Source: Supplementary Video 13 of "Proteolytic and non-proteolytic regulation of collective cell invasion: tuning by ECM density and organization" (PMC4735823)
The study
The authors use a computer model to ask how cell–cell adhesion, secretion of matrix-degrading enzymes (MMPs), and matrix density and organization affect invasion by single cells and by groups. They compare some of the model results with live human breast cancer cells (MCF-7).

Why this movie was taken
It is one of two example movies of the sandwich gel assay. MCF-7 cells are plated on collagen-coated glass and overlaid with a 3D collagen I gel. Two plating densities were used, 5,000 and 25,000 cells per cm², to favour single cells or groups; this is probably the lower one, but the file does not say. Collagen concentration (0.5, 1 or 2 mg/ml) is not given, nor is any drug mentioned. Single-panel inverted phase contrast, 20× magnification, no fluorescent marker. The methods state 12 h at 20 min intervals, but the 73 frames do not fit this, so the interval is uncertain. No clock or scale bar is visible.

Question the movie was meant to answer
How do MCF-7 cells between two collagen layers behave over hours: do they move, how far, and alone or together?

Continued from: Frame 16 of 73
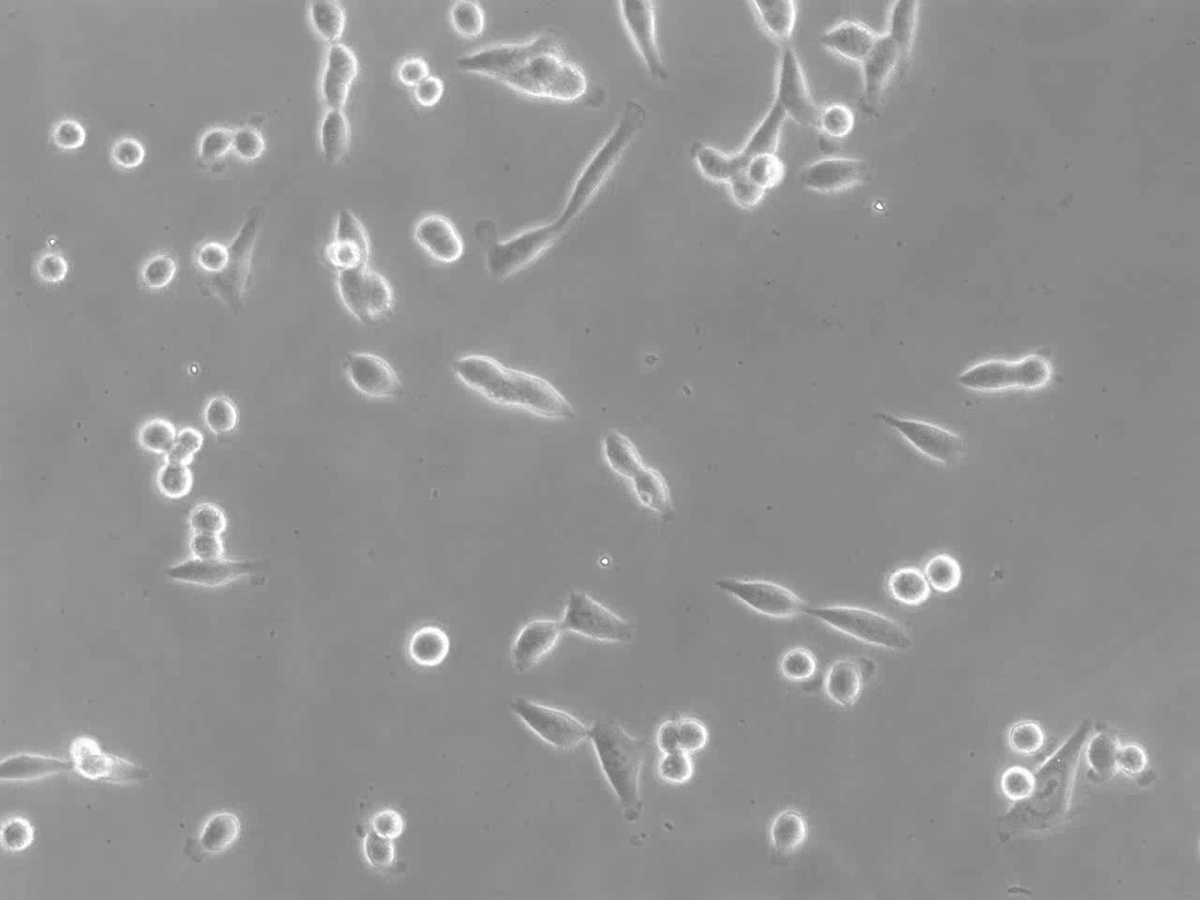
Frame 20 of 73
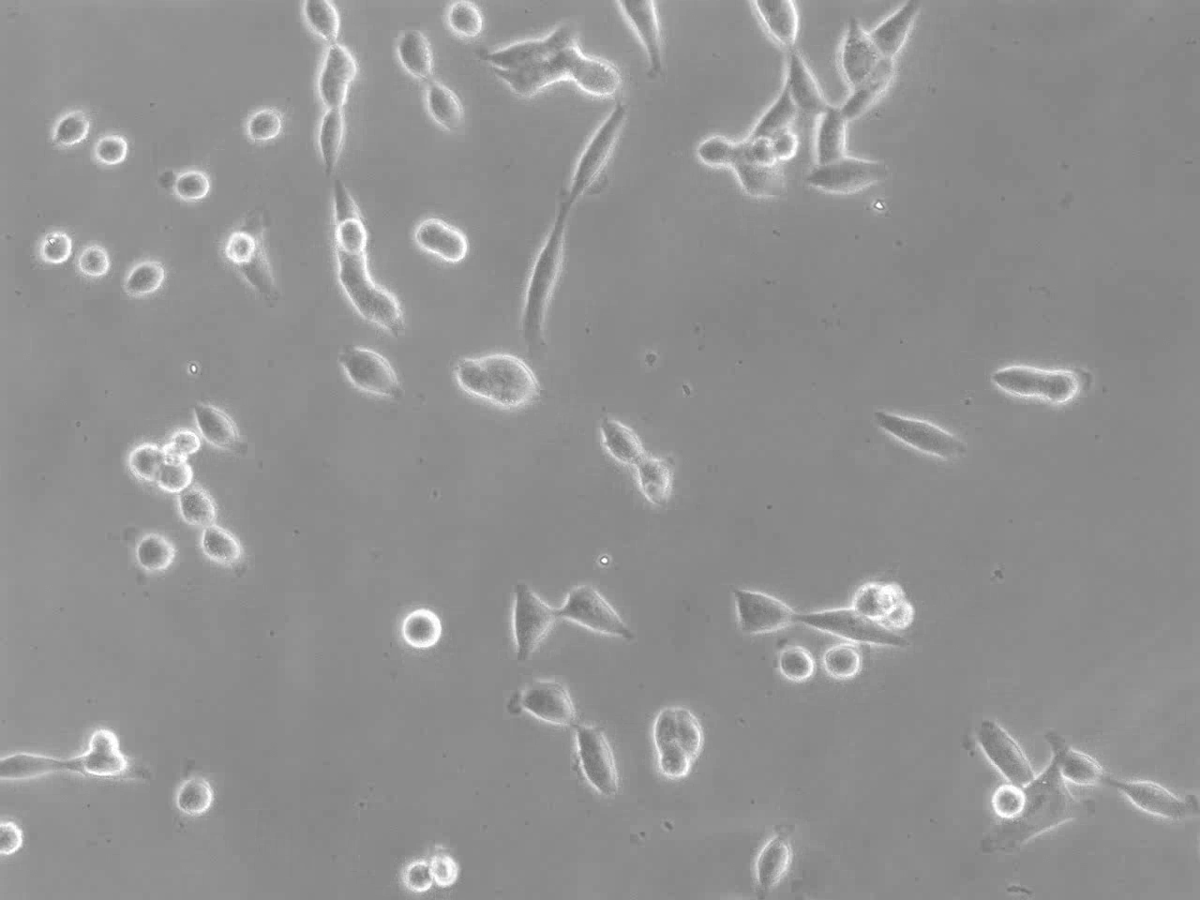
Daughter cells now respread, and so far their junctions bear the traction. Near the top, the round pair from the earlier division stretches into opposed spindles with its contact intact. Beside the large spread cell, the rounded pair also elongates, the outer cell reaching away yet staying joined, and another round neighbour flattens within one interval. Divisions continue: the outer of the two bright round cells at right splits, and the group then settles against a spindle, while a cell that had rounded up inside the upper-right chain also splits in two and stays in the chain.

Joined cells can migrate persistently. The joined pair at right has now moved about five cell diameters outward since the first frame, junction intact, behind a blunt front that is always on the same side; the spindle beside which it began has stayed put.

In the upper-right chain, the rounded spindle respreads without visible division and bridges the chain to the neighbouring group, which favours motile reshaping over mitosis. In the upper central pair, the lower cell first broadens its bent end, then extends downward as the side arm disappears; probably one of two competing protrusions won.

Weaker contacts remain transient: the upper-left pair separates, and two round cells below the right-hand joined spindles touch, then part. A round cell also enters from the left edge and travels more than a diameter.

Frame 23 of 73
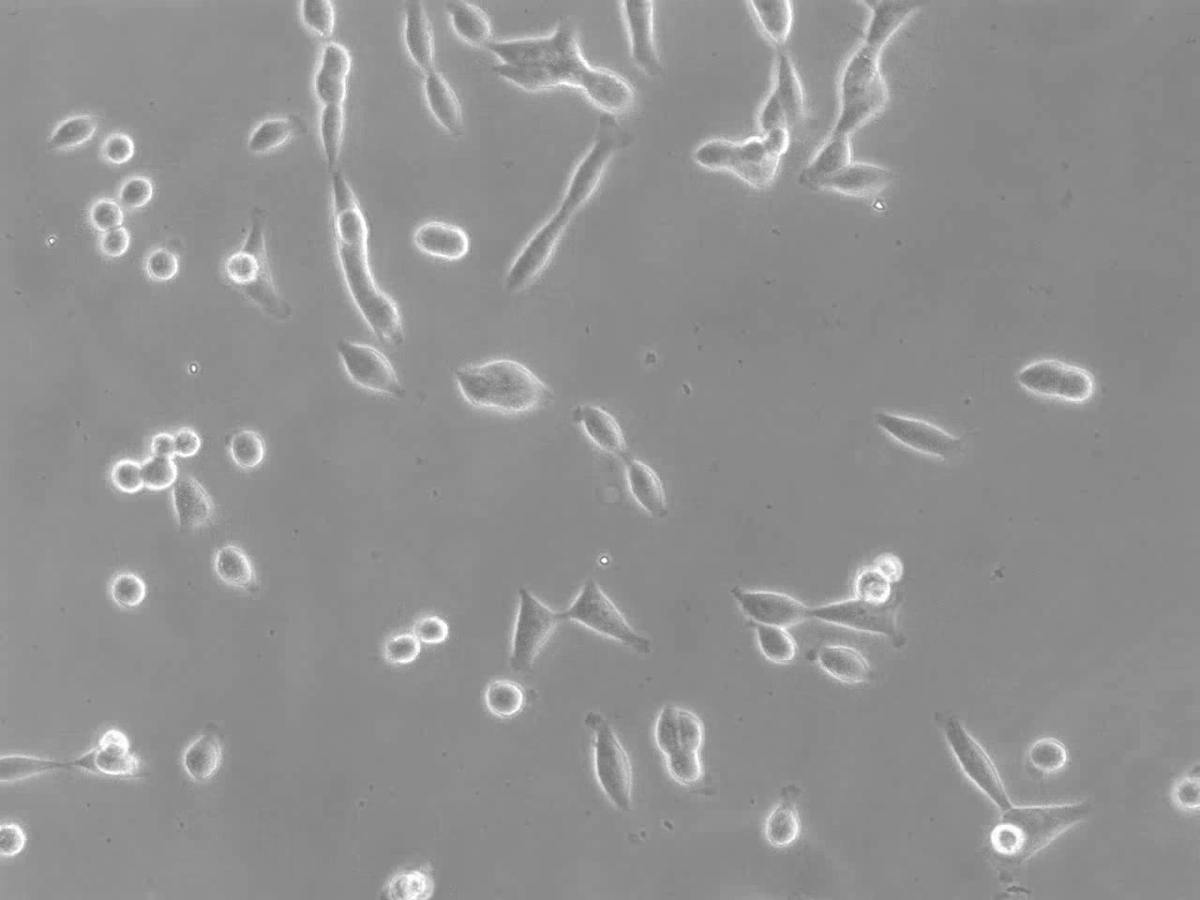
Cell groups are being remodelled, with some junctions yielding while new contacts form. Beside the large spread cell, the stretched outer pair holds its thin junction, then parts within one interval; both cells round up apart, as expected when stored tension is released. The bridge between the upper-right groups also disappears. The lower-middle pair separates as its upper cell rounds up and moves toward its former protrusion.

At upper left, two round cells meet and a third, led by its protrusion, joins them, so single cells can migrate into a group. Near the top, a round cell elongates and contacts the clump.

The upper central pair again keeps its neck: the upper cell shortens first, then extends back outward as the lower cell's far end recoils. Alternating adhesion release at the ends probably spares that junction, but yields little net travel. The bright round cell left of the joined triangular cells divides. It is the second of the two lower-left spindles that rounded up near the start, so it stayed round for about 19 frames, against about four in cells whose whole sequence was seen; its mitosis was probably delayed.

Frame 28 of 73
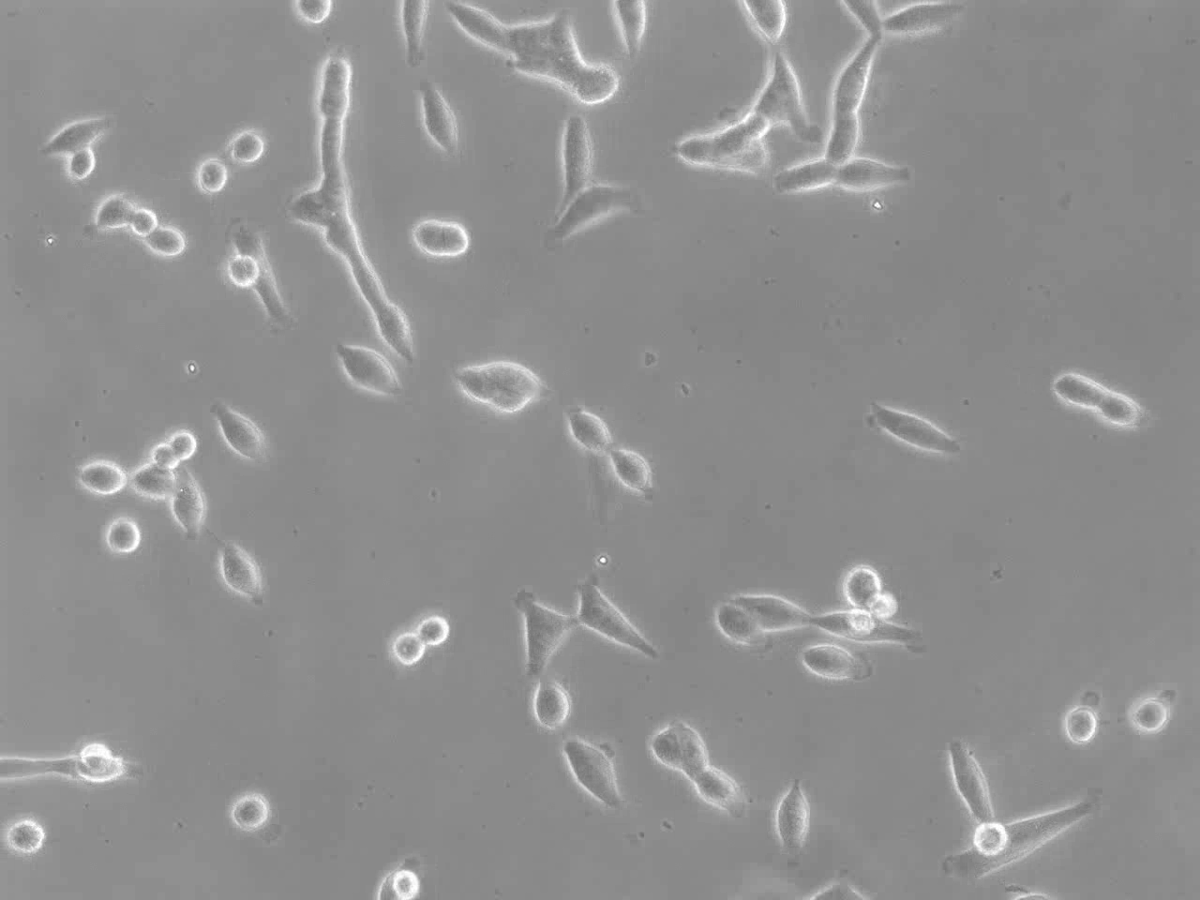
Cell–cell junctions now often survive a complete change in a cell's polarity. In the upper central pair, the lower cell holds its length, then pulls in its far end and shortens against the neck, before respreading crosswise within one interval. The neck persists, so matrix adhesions turn over faster than this junction, probably because cadherins there stay coupled to the actin cortex.

Cells also consolidate into groups. The two chain segments at upper left join into a continuous strand, with a new side protrusion near the join, and the upper clump absorbs its neighbour into a smoother outline. Beside the joined triangular cells, a round cell moves in and attaches. The compact pair at far right extends a leading protrusion and advances together by about half its length.

Weaker contacts still fail. The upper-left trio loses one round cell, so its joining was transient, and a nearby spindle pair separates. Two round cells at lower right travel up to two diameters behind blunt protrusions. No new division is clear.

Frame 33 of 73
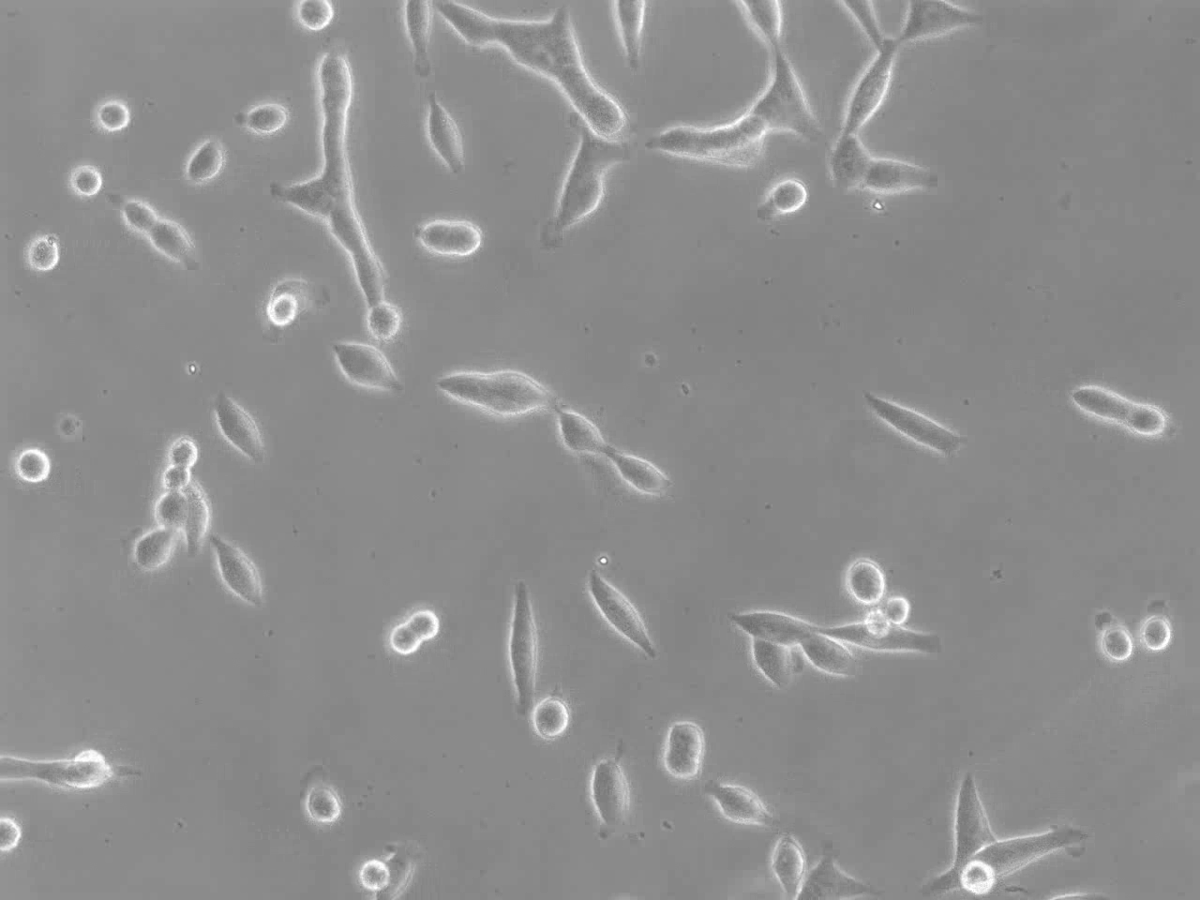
Cells now exchange partners, so groups persist while their membership changes. In the left-hand clump, one cell detaches, rounds and travels about two diameters away, while a neighbouring round cell moves in and attaches. Two rounded upper-left cells touch, stretch their junction and part. The joined triangular cells also separate and narrow into spindles, so even long-lasting contacts can yield.

Groups grow as well. The broad central cell elongates and meets the pair beside it, making a chain. The upper central pair compacts until its neck is indistinct, then contacts the upper clump as the clump extends toward it; whether the original junction survives is unclear. The cell at the lower end of the upper-left strand rounds up but stays attached, probably entering mitosis with its junction retained.

At lower right, two round cells advance steadily in parallel by about two diameters behind their dark protrusions, supporting the link between stable polarity and efficient single-cell movement.

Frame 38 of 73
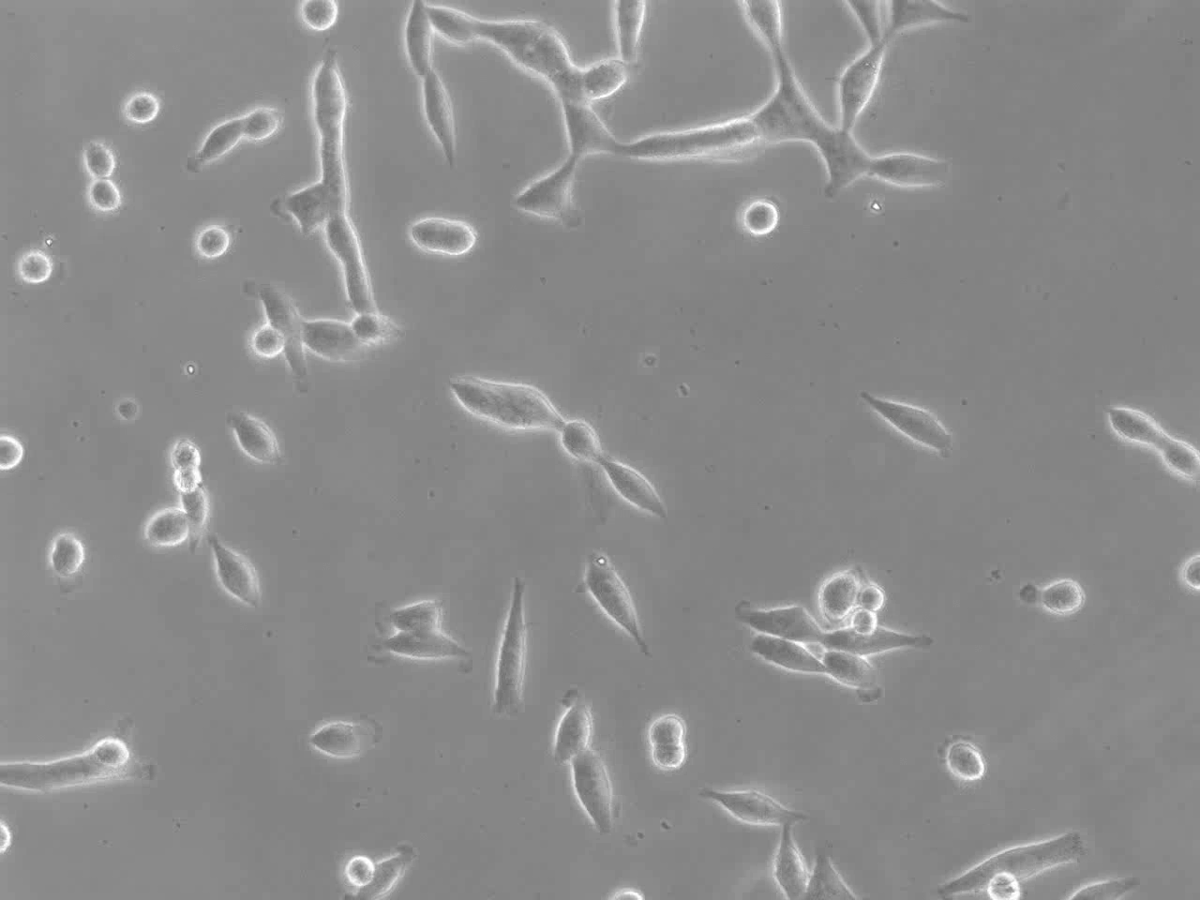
Cell–cell junctions now link separate groups into one branching network. Across the top, the upper clump, the spread cell beside it and the upper-right chain meet end to end and stay joined as their links thin under apparent tension. At upper left, the strand's rounded end cell elongates and protrudes without dividing, so my mitosis reading there was probably wrong; with the spindle below, it reaches a flattening neighbour.

Weaker contacts are exchanged faster. The upper-left pair stretches apart, both cells round up, and within one interval one contacts a nearby round cell. A lower-right spindle also leaves its partner and rounds up abruptly. One cell leaves the left-hand clump and travels away rounded.

The compact pair left of the long central spindle respreads side by side, contact intact. To the right of that spindle, an oblong body opens a cleft between two lobes; it is what remains of a tight group of joined cells after one left, so the cleft is an old junction reappearing rather than a division. The far-right pair reaches the edge of the field still joined, about eight cell diameters from where it began. The two parallel lower-right travellers now diverge, one behind a dark protrusion, so their earlier shared direction was not a lasting coupling.

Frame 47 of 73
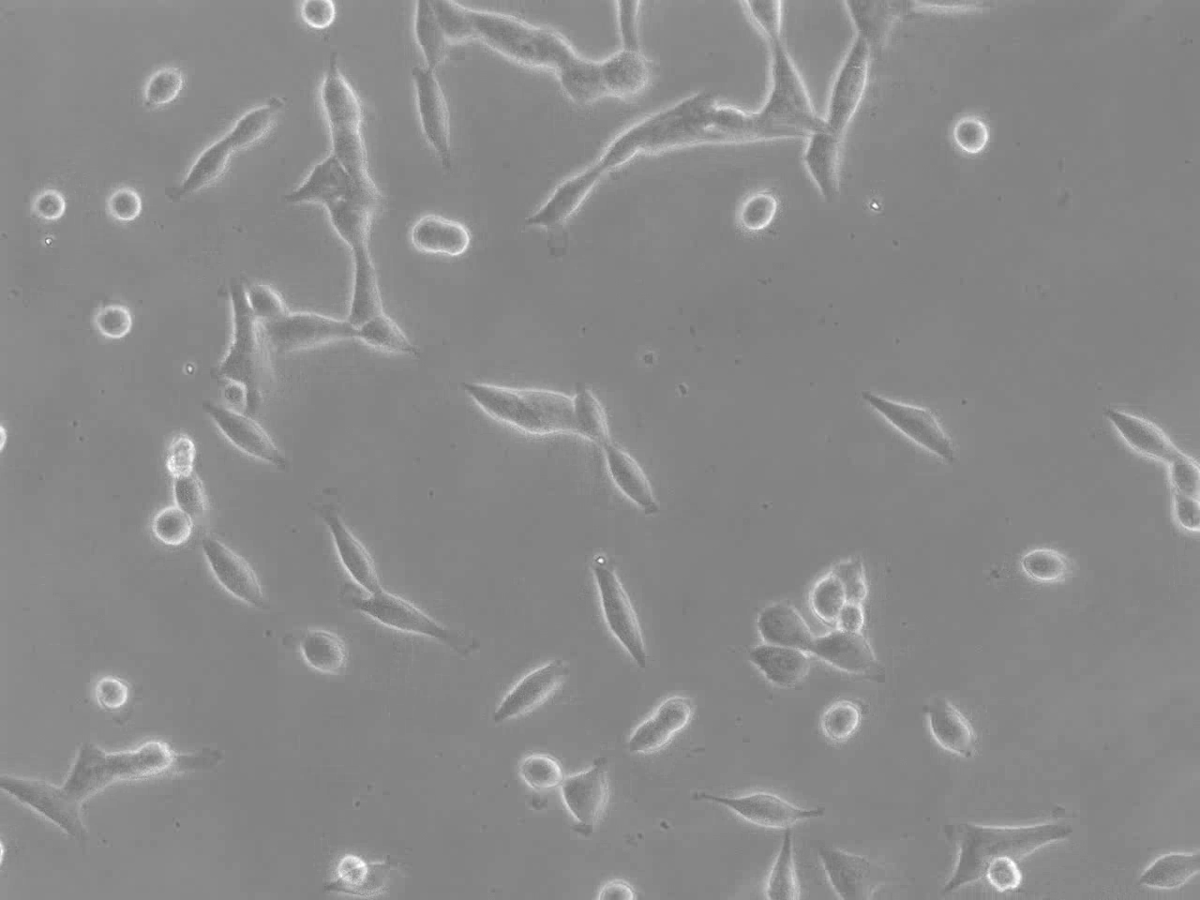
The branching network now gives way at one link while its other junctions hold. The cell between the upper clump and the long cell thins at the clump side and lets go, stays joined to the long cell and swings into line with it. At the network's right end, a spindle detaches, rounds up and travels about two diameters. Cohesion probably fails where local tension exceeds cadherin strength.

Groups still recruit cells. At left, a round cell travels to the strand's spread neighbour, attaches and flattens, and a round cell already attached there spreads as well. The right-hand cluster sheds a cell that rounds up; the remaining spindles later shorten abruptly, probably as tip adhesions release.

The lower-left side-by-side pair slides end to end without parting, so its junction can reposition. A passing round cell touches that pair, then leaves. The compact two-lobed pair farther right lengthens but stays joined. The far-right pair has stopped advancing: its rear cell stretches between a fixed rear tip and its partner, which meets a third cell at the edge of the field.

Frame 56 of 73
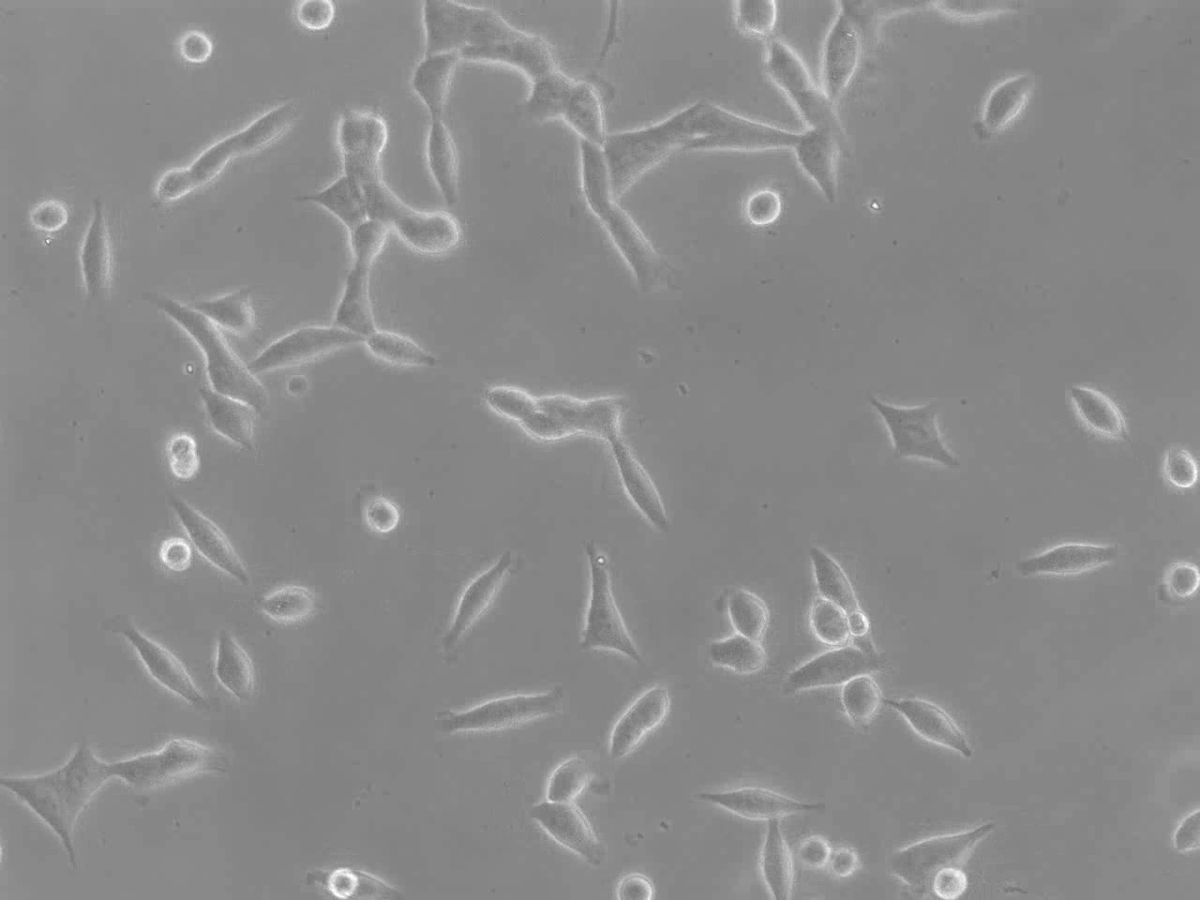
The broken network link is remade, so failure there was reversible. The detached end cell first broadens and reaches back toward the upper clump as the clump advances, and they meet; the cell then stretches away along its other side while the junction holds. Groups also recruit: the upper-left strand sends out a fine protrusion that captures the compact two-lobed body beside it, rounded since the first frame, and a rounded single attaches to a nearby pair.

Other long-lived contacts rupture. In the lower-left pair the contact narrows first, the lower cell adds a third protrusion and turns its axis, and the link then breaks within one interval, its partner rounding up. Changing pull direction probably concentrated load on a shrinking junction. The far-right pair, joined since the first frame, also parts in one interval, and its rear cell recoils and shortens. The right-hand cluster releases two cells that remain together, while a round cell and a spindle join its other side.

Several rounded singles respread without dividing, whereas one near the bottom splits in two, probably mitosis. In the left-hand clump a long-rounded cell also splits, and the clump comes apart. The isolated right-of-centre spindle becomes four-pointed and stays put, as competing adhesions would predict.

